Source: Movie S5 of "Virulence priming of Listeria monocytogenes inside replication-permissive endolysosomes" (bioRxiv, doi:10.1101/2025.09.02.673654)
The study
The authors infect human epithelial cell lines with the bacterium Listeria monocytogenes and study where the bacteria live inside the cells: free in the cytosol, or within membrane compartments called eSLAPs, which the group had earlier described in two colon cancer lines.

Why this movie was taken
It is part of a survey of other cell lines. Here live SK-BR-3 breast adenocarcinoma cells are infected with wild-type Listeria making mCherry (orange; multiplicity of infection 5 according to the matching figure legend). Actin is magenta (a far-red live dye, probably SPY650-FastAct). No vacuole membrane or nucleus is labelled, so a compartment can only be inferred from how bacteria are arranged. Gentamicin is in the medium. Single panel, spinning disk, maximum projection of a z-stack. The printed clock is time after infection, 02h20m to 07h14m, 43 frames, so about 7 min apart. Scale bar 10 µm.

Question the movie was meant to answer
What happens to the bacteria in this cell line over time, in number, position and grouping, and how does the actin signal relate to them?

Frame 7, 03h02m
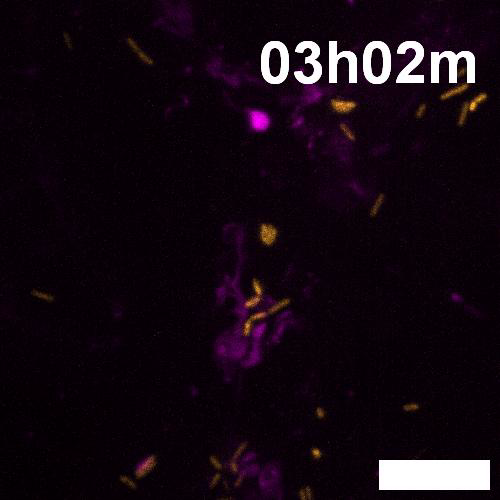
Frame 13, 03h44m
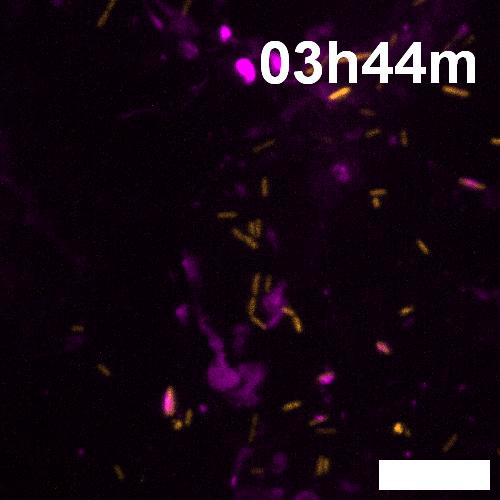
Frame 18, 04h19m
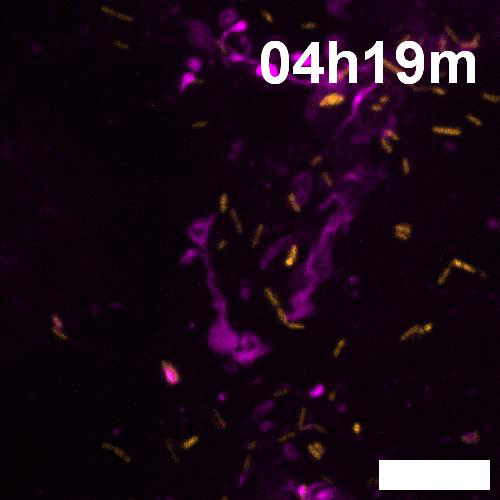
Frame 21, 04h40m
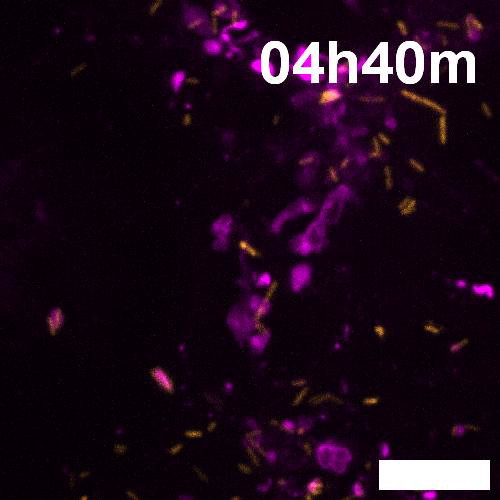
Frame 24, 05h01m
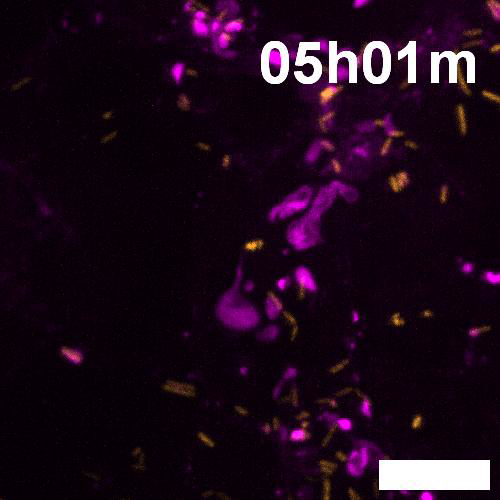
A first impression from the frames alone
A long-lived actin coat disappears within about one frame, leaving two intact parallel rods. Seen: actin covers this unit from about 02h48m, brightens, weakens by 04h54m and is nearly gone at 05h01m, while mCherry persists and two side-by-side rods become plain. Established: an actin coat implies contact with host cytosol. Inference: the coat was disassembled or shed for both rods together, for example by ActA loss or masking, failed Arp2/3 recruitment, a host cage dissolving, or membrane recapture. Dilution by division should be slower. A host actin body sliding off is less likely, because the coat follows the unit through drifts and turns for about two hours.

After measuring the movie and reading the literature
Bacterial pair abruptly loses its actin covering
In one case, a tight pair of Listeria that had carried a bright patch of host-cell actin for about two hours lost about nine tenths of what remained between two images seven minutes apart, while the bacteria kept their size, shape and brightness; why is not known.

Listeria in the cytosol use ActA to gather host actin as clouds or tails. What makes a bacterium lose that actin again is less often filmed. In this SK-BR-3 movie one compact pair of rods gains actin from about 02h48m, is bright by 04h05m, and is bare at 05h01m. The observation is real; its cause is untested, and it is one event.

Blue (actin) per unit pixel is 50 at frame 23, 11 at frame 24 and 5 at frame 25, while mCherry stays at 30-33. With bleed-through removed, the three intervals before keep 78-91% of the actin and the interval from 04h54m keeps 9%. Relative to mCherry, the weakening beforehand is about 26% over some 20 min; an apparently longer decline is partly shared by mCherry.

Artefacts fail. The unit moves under 1 um and keeps its length and orientation. The one other isolated coated unit tracked reads 73 and 72 across the same frames and never becomes bare. The stack is maximum-projected, so a shift within it would not hide the actin.

'Coat' overstates what is seen: the actin is usually narrower than the pair and off-centre, and both rods are already resolvable in mCherry before the loss.

In-place disassembly after nucleation stops is my preferred explanation, at about 55%. No free body of similar brightness appears nearby (about 1,360 against 17,800 summed units). Detachment of an actin body remains a serious rival at 25%: 7 min is long, the actin is asymmetric, and another pair in this movie shows a patch that comes and goes in three frames. ActA loss or masking, a cage or membrane capture need labels that are absent.

None of 5 other movies opened shows the same thing. An MCF-7 unit loses actin over about 28 min in a dimming movie, Huh-7 gives no traceable case, and the LoVo movies were only sampled.

The paper uses Movie S5 to show an eSLAP. Fig S1B shows bacteria only and ends at 03h37m; Fig 6 times actin gain. The nearest published result that I opened is gradual, non-synchronous loss of ActA and actin over days before LisCV capture (PMC5708623). What remains is a single fast, early loss, measured cleanly but without mechanism. Imaging tagged ActA with actin every 15-30 s would show whether ActA goes first or the actin leaves as a body.

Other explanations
1) An actin body attached to the pair detached and left (about 25%). For: asymmetric shape; many free rounded actin bodies in this cell; at (365,383) another rod pair shows an actin patch for three frames that shifts position and is gone by f41 (blue 43, 43, 37, then 12). Against: largest new spot within 60 px about 1,360 summed blue against about 17,800; the body followed the pair for about 2 h. Test needed: seconds-scale imaging; cannot be run. 2) Membrane recapture or xenophagy (about 7%). For: actin-free cytosolic bacteria are captured in published work. Against: that occurs over days; no membrane label here. 3) A host actin or septin-associated cage dissolving (about 7%). For: the pair stays together. Against: it stays together after the loss too; no marker. 4) Actin shell at a protrusion or invagination that resolved (about 5%). For: such shells are published. Against: no visible cell border at the unit, though borders are poorly marked. 5) Artefact (about 1%). Against: mCherry, size, orientation and the second unit stable; maximum projection. Dilution by division is not supported: size and mCherry do not change in the interval.

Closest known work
PMC5708623 (opened, passages) is the nearest: in HepG2 and JEG3 cells bacteria non-synchronously stop making ActA and lose F-actin before capture in LisCVs; actin-positive bacteria 70% at 6 h to 5% at 72 h, ActA decline beginning at 24 h. Same: bacteria become actin-free. Left as new: one unit followed live, at 5 h, losing 91% within 7 min; no ActA measured here. Abstract only, not opened: PMC3469565 (actin coats on Chlamydia inclusions, contrasted with actin 'flashing' in other pathogens); PMC8593688 (formin actin shell at Listeria invaginations); PMC6299245 and PMC4931556 (septin cages); PMC7580998 (same group's earlier live imaging inside vacuoles); PMC2699634 (ActA polarity and motility).

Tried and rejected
Rejected: identity swap, bleaching, focus, saturation, duplicate frames, whole-field change. Automated drop search recovered this event as a positive control and gave 5 other flags here and 1 in Huh-7. None is accepted as a second long-lived coat lost abruptly: the one at (365,383) is a three-frame patch that counts for the detachment rival; (242,255) and (336,173) lie beside actin bodies or in a crowded zone; (305,481), (359,153) and the Huh-7 flag were not resolved by hand. Greater mobility after loss: median step 11.8 px before, 13.9 px after, not convincing. Long decline from f16: withdrawn, since mCherry fell too.

